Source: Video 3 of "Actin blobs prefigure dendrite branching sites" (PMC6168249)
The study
The authors image F-actin live in the dendrites of class IV dendritic arborization (da) sensory neurons in intact Drosophila larvae, and ask how F-actin is organised in dendritic shafts and how this relates to dendrite shape.

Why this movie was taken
It is part of the basic description of F-actin in otherwise normal dendrites. Green is LifeAct, an F-actin marker, expressed with ppk-GAL4; magenta is CD4-tdTomato, a membrane marker that outlines the dendrites of the same neurons. Larvae were probably early third instar (about 72 h after egg laying), mounted alive under a coverslip. The view is a close-up of a dendrite that includes a branching site. There is one panel: the first frame shows only green and the last shows green and magenta together, so the display may switch between channels; when it does so is not stated. The printed clock reads 0.00 min in the first frame and 2.80 min in the last; many frames are repeats. A red scale bar is drawn, but its length is not given. The exact frame interval is not stated.

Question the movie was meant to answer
How is the F-actin signal distributed in the dendrite around a branching site, and does it change over time?

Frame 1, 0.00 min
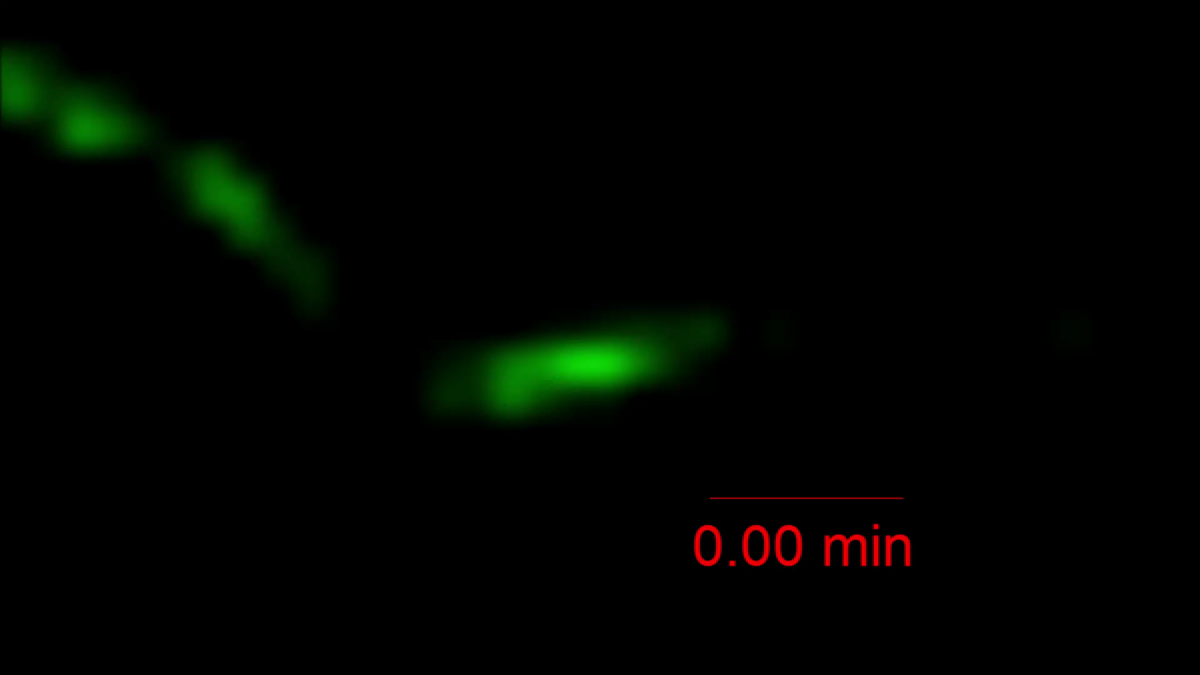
A class IV da neuron spreads its branched dendrites flat beneath the larval epidermis, where they sense harmful stimuli. Microtubules support the main dendrite shafts. F-actin is known from other work to line the cortex of neurites and to drive the filopodia-like outgrowth of new branches, and its filaments turn over as subunits are added and lost. LifeAct binds these filaments reversibly, so a local rise can mean more assembly, bundling or delivery of filaments, although a thicker stretch of dendrite would also look brighter. The experiment asks whether F-actin around a branching site is continuous or patchy, and whether it stays put over about three minutes.

At the start, F-actin is unevenly distributed along the dendrite. A series of moderate patches lies along one stretch, and beyond a gap a longer, stronger accumulation peaks near its middle and fades at both ends, with barely detectable specks further along. The gaps hold too little LifeAct to show at this display setting, which does not prove that actin is absent. Because the membrane marker is not shown, the shaft cannot be traced through the gaps or the branch point located; the strong accumulation probably sits at or near it. One frame cannot tell stable patches from transient ones.

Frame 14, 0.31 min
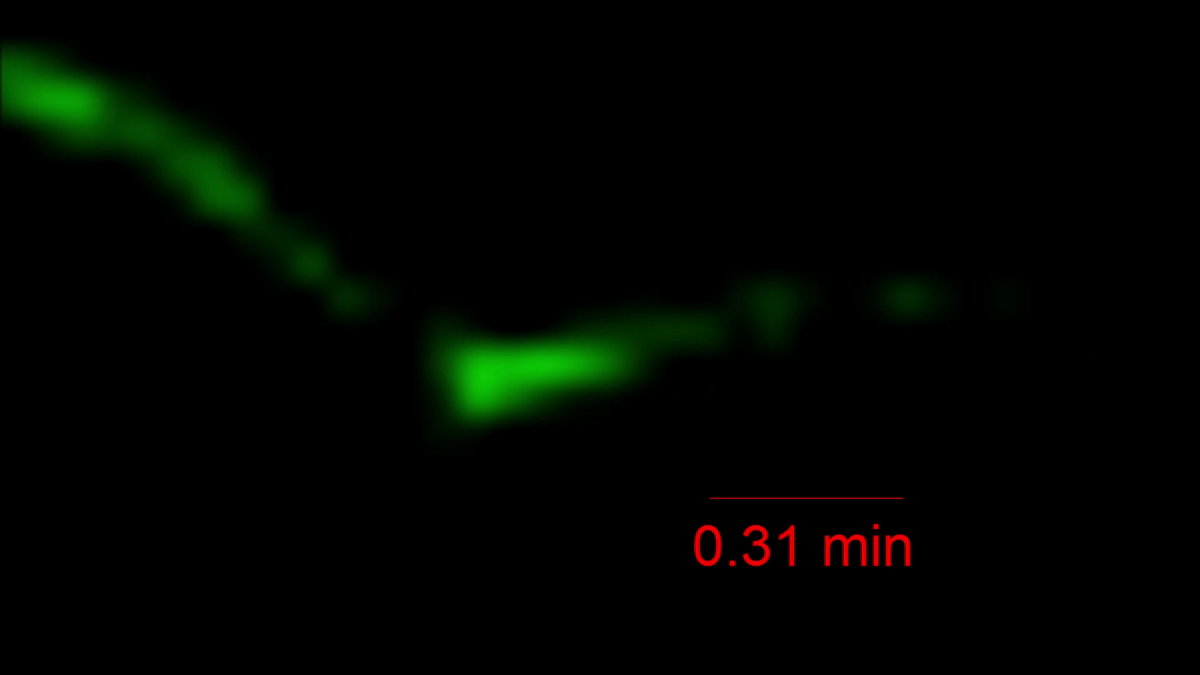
Within about 19 seconds the dendrite has redistributed its F-actin, so these accumulations are not fixed deposits. In the strong accumulation, the LifeAct peak has moved to the end facing the gap, which is now a broad wedge, while its former centre and opposite arm have dimmed. The accumulation's far tip has barely moved, which argues against the whole dendrite simply drifting. The wedge is probably where branches meet, but the membrane marker is still needed to confirm this.

Along the other stretch, separate patches have given way to a more continuous band with faint specks reaching into the gap, and weak patches have appeared beyond the strong accumulation. F-actin is therefore present where little was detectable before. Local filament assembly and loss could produce this, as could movement of existing filaments along the shaft; two time points cannot separate them. A small focus change could account for some of the faint patches, but less easily for the shifted peak.

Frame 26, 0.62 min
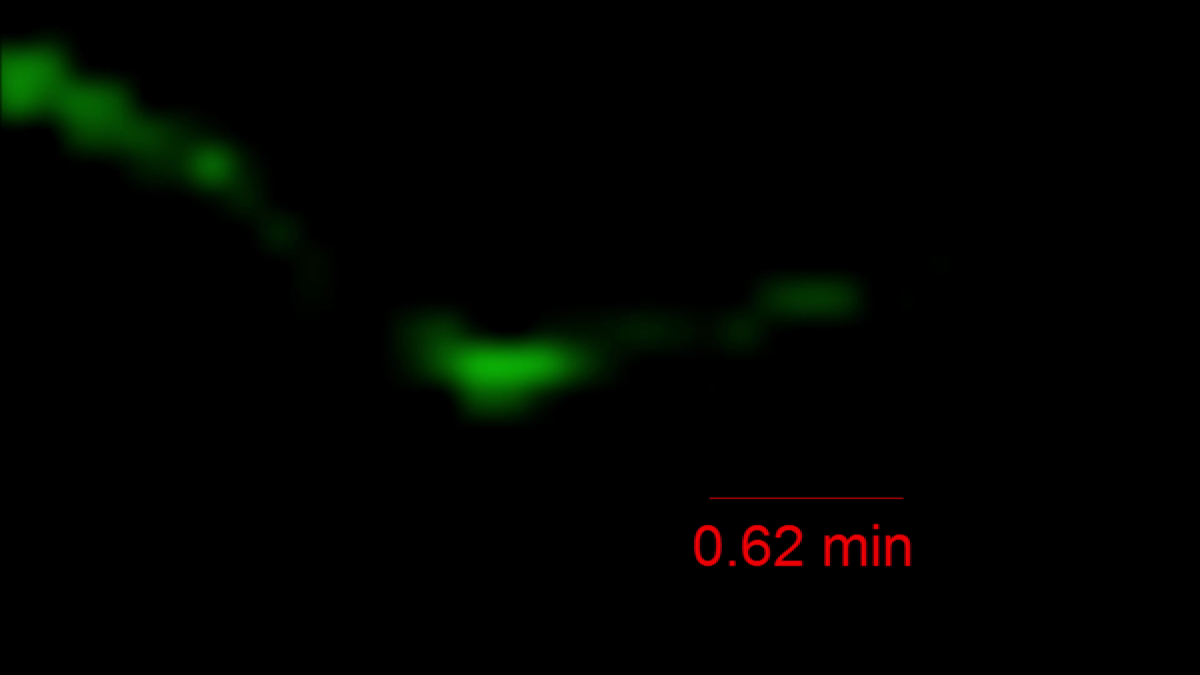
The dendrite keeps its main F-actin accumulation in roughly the same place while remodelling its edges. LifeAct has dimmed at the core and along the arm leading away from the gap, yet a new lobe reaches into the gap and a blunt bulge remains on one side. The three-pointed outline fits actin extending into branches that meet here, though the unseen membrane must confirm this.

Elsewhere, the more continuous band has become patchier and its faint specks nearest the gap have nearly vanished. Beyond the accumulation, two weak patches have given way to one elongated patch between them. Gains beside losses argue against photobleaching or a uniform focus change as the sole cause. Probably, filaments are assembling and disassembling locally at a site that stays actin-rich, but sampling every 19 seconds cannot show whether the two distal patches merged or were replaced.

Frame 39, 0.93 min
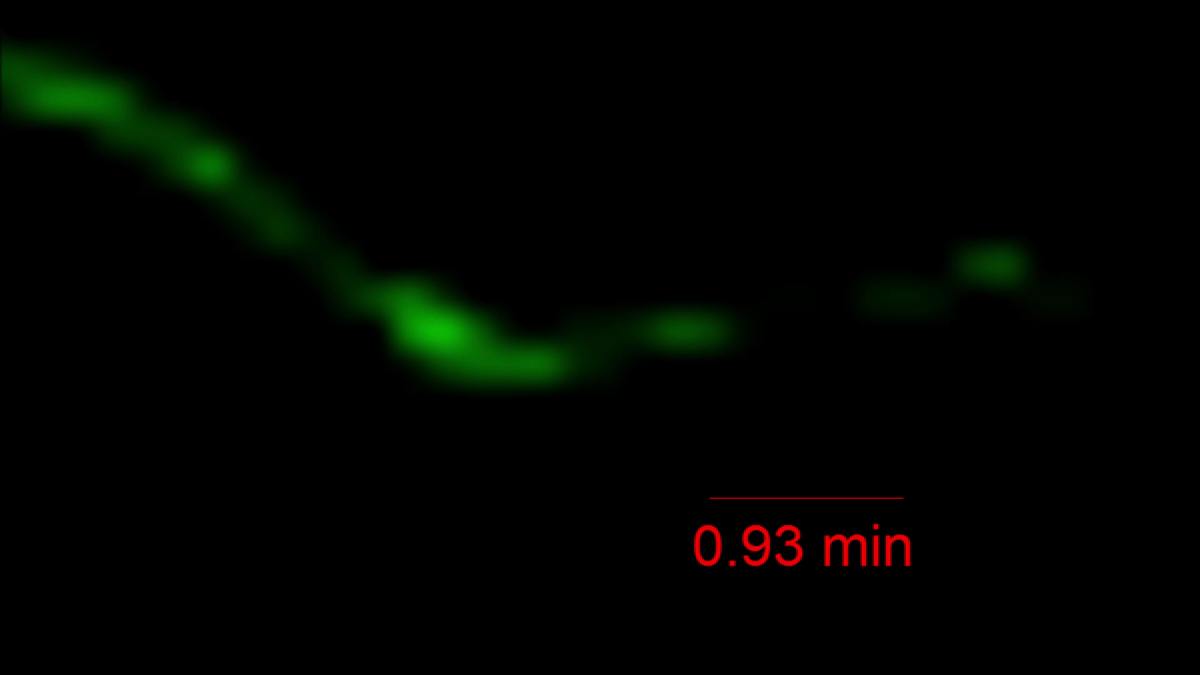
The dendrite now has detectable F-actin across the former gap: a weak LifeAct bridge joins the stretch on one side to the strong accumulation. The dark gap was therefore a low-actin state of a continuous shaft, not a break in the dendrite. The accumulation's peak has shifted back toward this bridge, leaving a dimmer second lobe behind. A small patch on the far side of the bridge has stayed in place, which argues against whole-dendrite drift, although a slight focus change could add to the bridge.

Beyond the accumulation, the elongated patch has faded while one patch has strengthened closer in and another has appeared farther out. Local assembly and disassembly probably explain this better than one patch sliding along the shaft, though splitting or transport remains possible between samples. The side bulge has gone and the accumulation now follows a single curved path, so its earlier three-pointed outline is weak evidence for a branch point.

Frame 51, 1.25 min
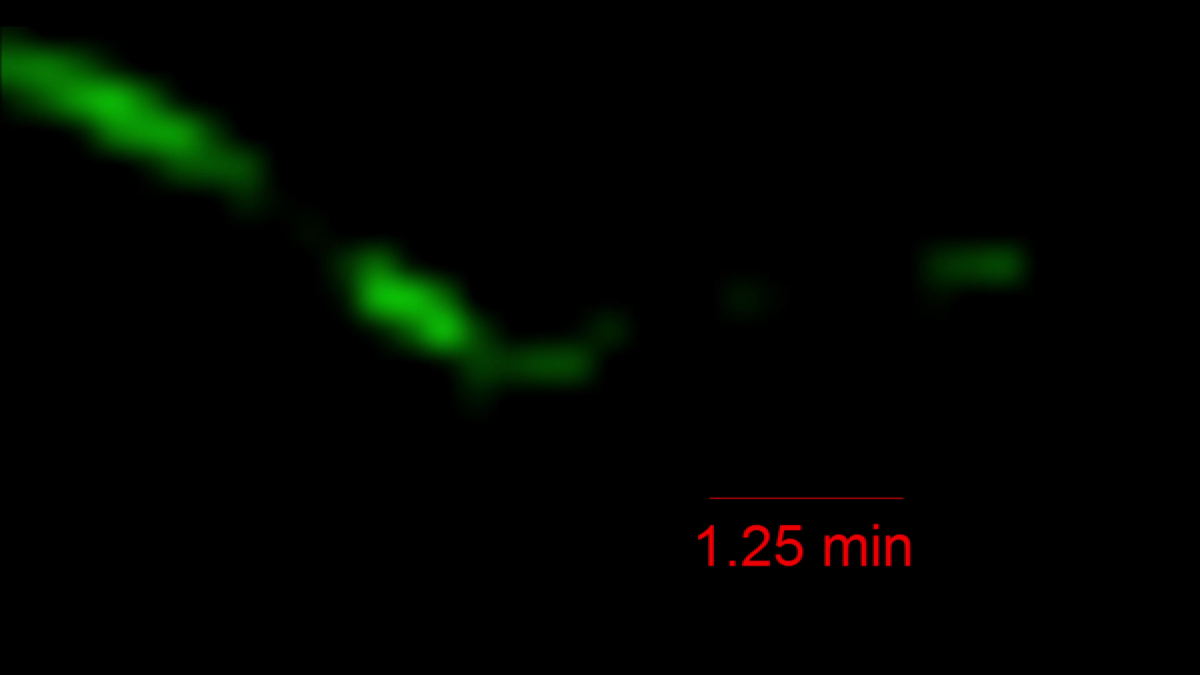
The dendrite has lost most of its F-actin bridge, leaving only a trace of LifeAct in the reopened gap, while actin has built up on both sides. The low-actin state is therefore reversible: this segment has gained and lost detectable F-actin within about 40 seconds. On one side, separate patches have become a continuous band nearly as bright as the main accumulation. That accumulation's peak has shifted farther toward the gap, but its dimmer second lobe remains in place, arguing against whole-dendrite drift. Strong gains beside a loss also fit poorly with bleaching or uniform defocus.

Filaments in the bridge may have disassembled while others assembled on its flanks, or some may have moved outward into them; these samples cannot separate the two. Beyond the accumulation, the nearer patch has almost vanished, whereas the farther one persists and has lengthened inward, so neighbouring patches change independently. A faint side projection at the bend could mark a branch base, but needs the membrane marker.

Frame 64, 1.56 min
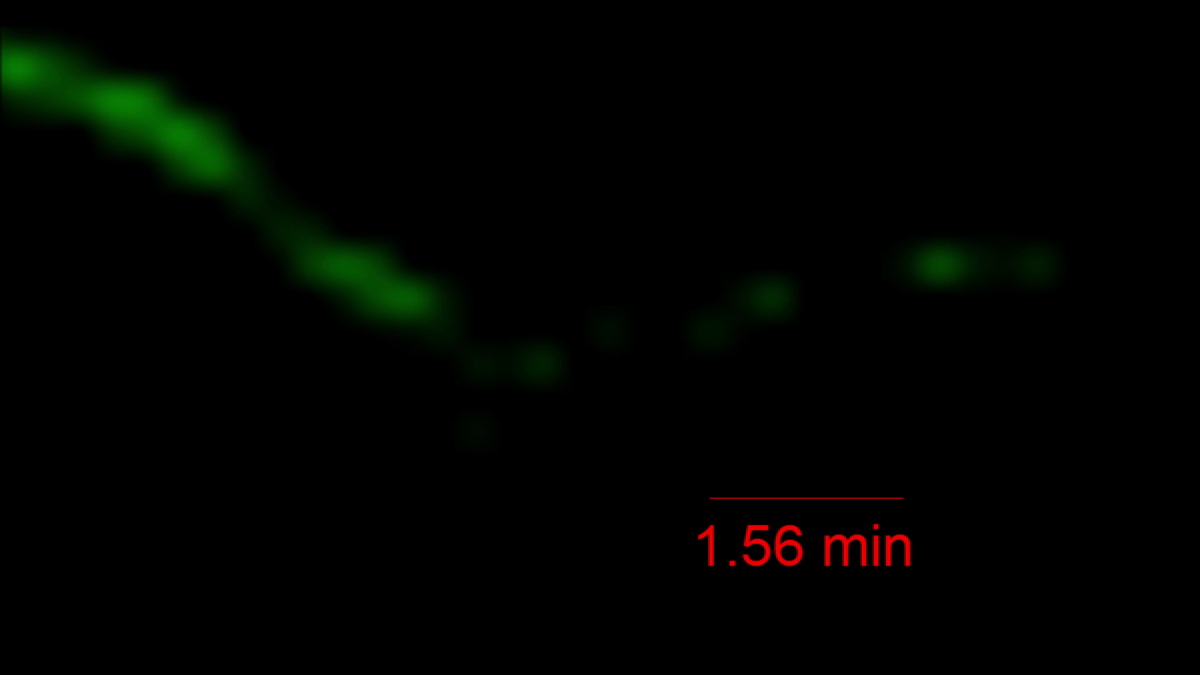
The dendrite has restored its F-actin bridge: a weak LifeAct band again crosses the gap, about 19 seconds after it was reduced to a trace. This second appearance supports reversible changes in local F-actin, although a slight focus shift could contribute. The main accumulation has dimmed strongly, and its remaining signal lies closer to the gap. Its second lobe has shrunk to weak specks in nearly the same place, so the dendrite has not simply drifted. Filaments may have moved from the accumulation into the bridge, or been lost in one place while assembling in the other.

The stretch across the gap has dimmed and become patchy again. Beyond the accumulation, however, nearer patches have strengthened and the farther one now peaks at its inner end, so uniform bleaching cannot explain the whole pattern. The side projection has given way to a barely detectable speck farther from the shaft, possibly actin in a side branch, but too faint to establish one without the membrane marker.

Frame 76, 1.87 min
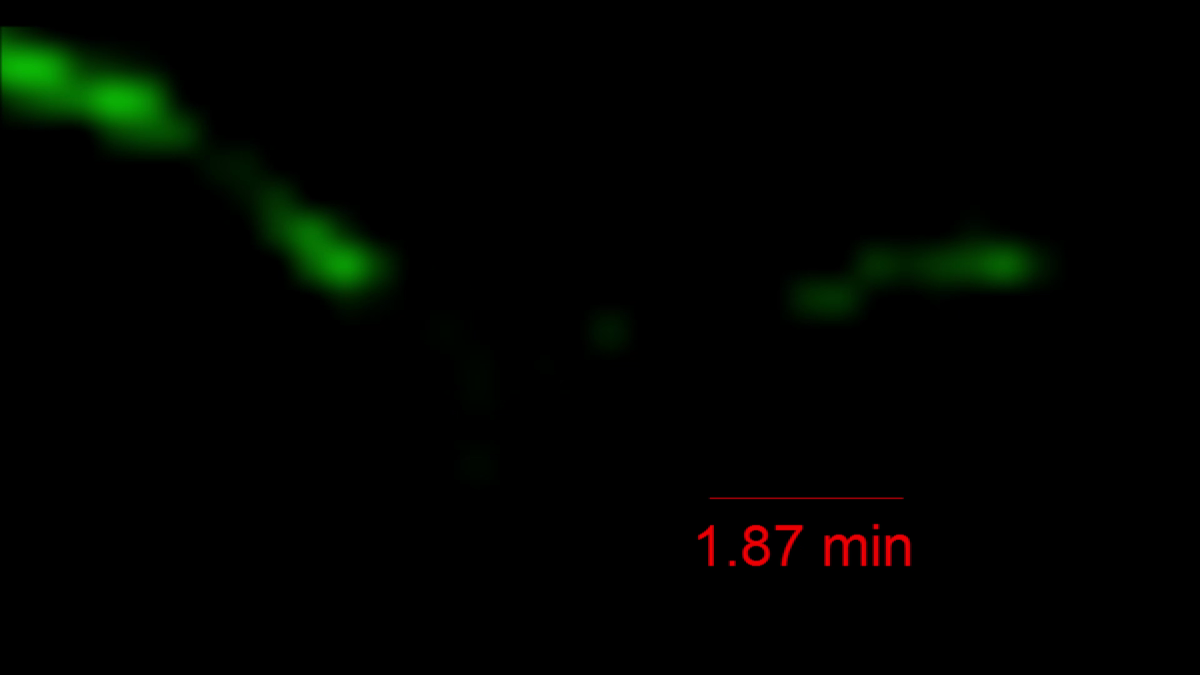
The dendrite now has little detectable F-actin at the bend, while LifeAct has strengthened on the side facing the gap. The accumulation's inner half has brightened in place and extended into the former bridge, but its outer half and second lobe are almost gone. This continues a stepwise shift seen since 0.93 min, so a pool of filaments may be moving along the shaft, though assembly at one end and loss at the other would look similar. The low-actin segment has moved too, as the band across it brightened but lost its near end.

Beyond the bend, one speck has stayed in place, arguing against drift of the whole dendrite. Two nearby patches have vanished, while actin farther out has formed a more continuous stretch peaking at its outer end.

A barely visible trail now runs sideways from the bend, making a side branch there more likely. If so, my earlier description of a site that stays actin-rich was wrong: the accumulation is not anchored to the branch point.

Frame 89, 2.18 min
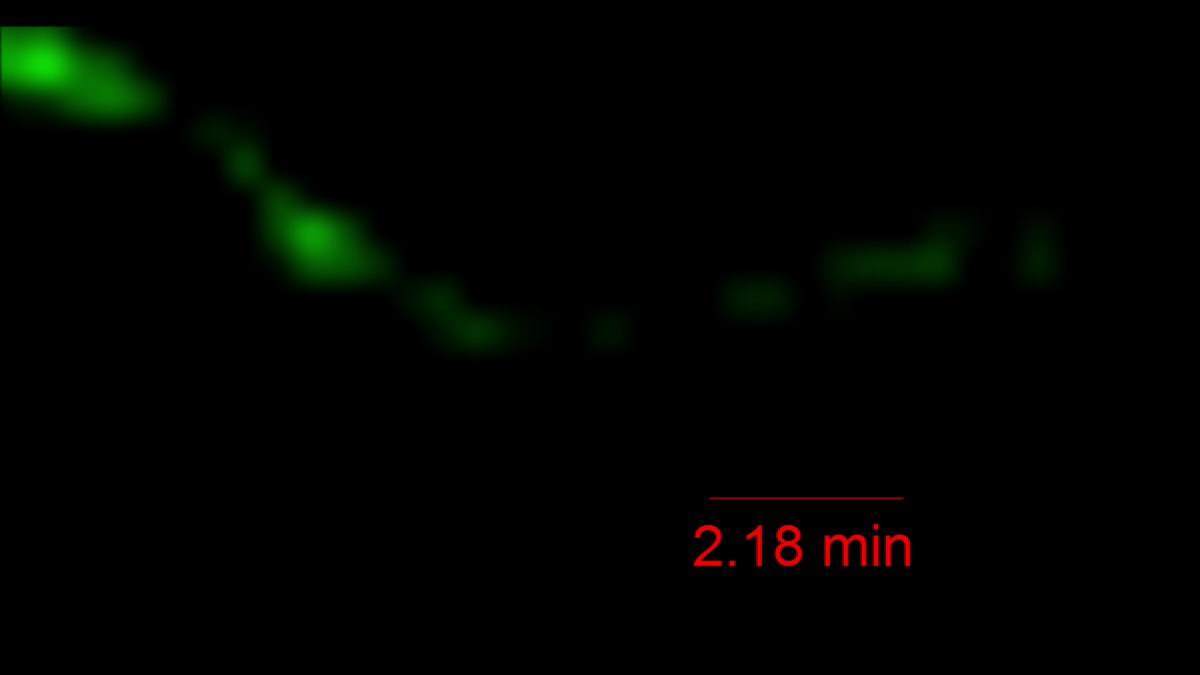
The dendrite continues shifting F-actin along its shaft while the bend regains some. The main accumulation keeps its outer edge in place, but its LifeAct peak moves another step toward the stretch across the gap. That stretch strengthens at its far end and loses its near end. Beyond the bend, the dimmer band and the patch inside it also lie closer to the bend, as if displaced the same way. These shifts follow the shaft's changing direction and one weak speck stays put, so whole-dendrite drift fits poorly. This modestly favours actin moving along the shaft, whether by transport or by assembly ahead and loss behind, but matching patches across 19 seconds remains uncertain.

The F-actin newly visible at the bend is not simply left behind, because little was detected there before; local assembly is likely. The faint side trail has vanished, weakening my case for a side branch there, although a branch could persist without detectable LifeAct.

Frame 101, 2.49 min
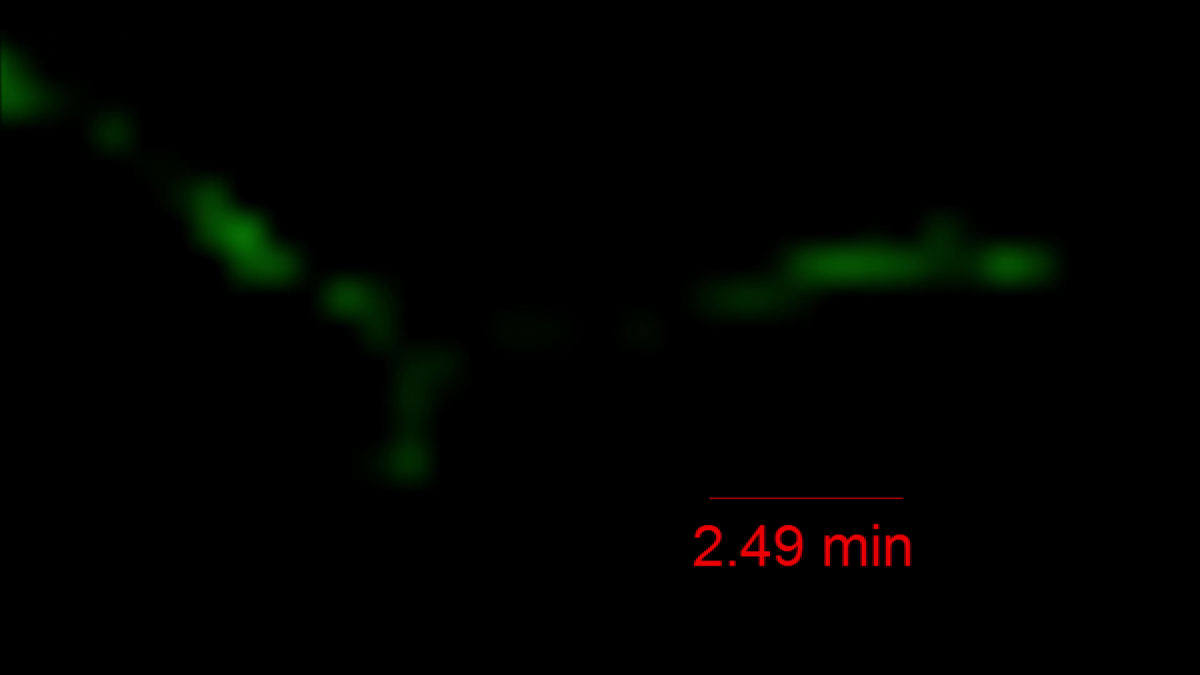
The dendrite now shows F-actin running sideways from the bend to a brighter patch at its end, which strengthens the case for a side branch there and reverses my last doubt. Because a trail also appeared at 1.87 min, actin is probably refilling an existing branch, though new outgrowth remains possible until the membrane is shown.

The main accumulation has dimmed and narrowed. It now lies off the line the shaft's signal followed 19 seconds ago, and the stretch across the gap and the actin near the bend are displaced in the same direction. The dendrite itself has therefore probably moved on this side, by about a third of the scale bar, perhaps with a larval body movement. The shaft's signal kept its line from 1.87 to 2.18 min, so this jump does not explain the earlier shifts of actin along the shaft, although it makes this interval's changes hard to read.

Beyond the bend, positions change less while LifeAct strengthens and nearly joins separate patches. Local assembly or delivery of filaments probably contributes there, although a focus change accompanying the movement could too.

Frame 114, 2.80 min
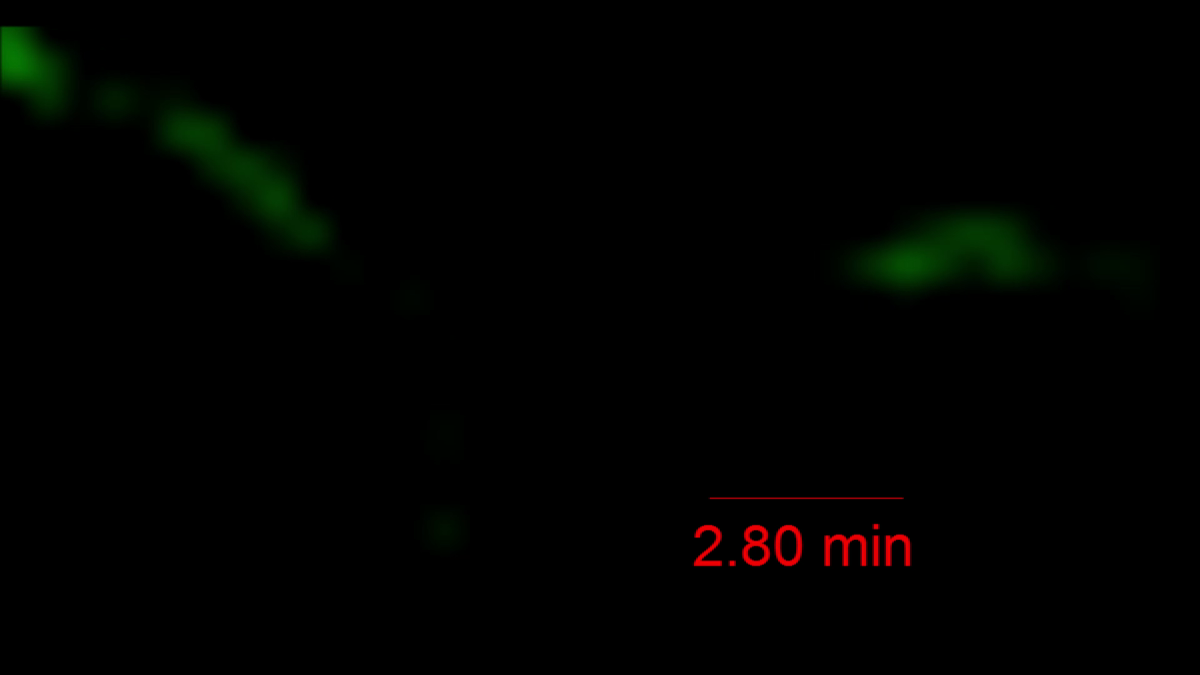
The dendrite empties the bend of detectable F-actin while keeping substantial pools on both flanks. The main accumulation is dimmer but longer, so its filaments may have spread along the shaft, or disassembled at the core while others assembled at the ends. It and the weak patch beyond it have swung back sideways, onto the line that the shaft's signal followed at 2.18 min. This return strengthens the view that this side of the dendrite was briefly displaced. A focus change could then explain part of the dimming, but not all the changes, since LifeAct brightens at the far end of this side; some of that actin may simply have been carried back into view.

On the opposite flank, the band keeps its outer end in place but loses the end nearest the bend and fills in an arch, so local turnover may contribute there. The side trail has broken into two very faint specks, the outer one farther from the bend. That could be outward-moving actin or branch growth, but is too weak to decide. With the membrane still unseen, F-actin appears patchy and changeable around the bend, with no lasting enrichment at the presumed branch point.

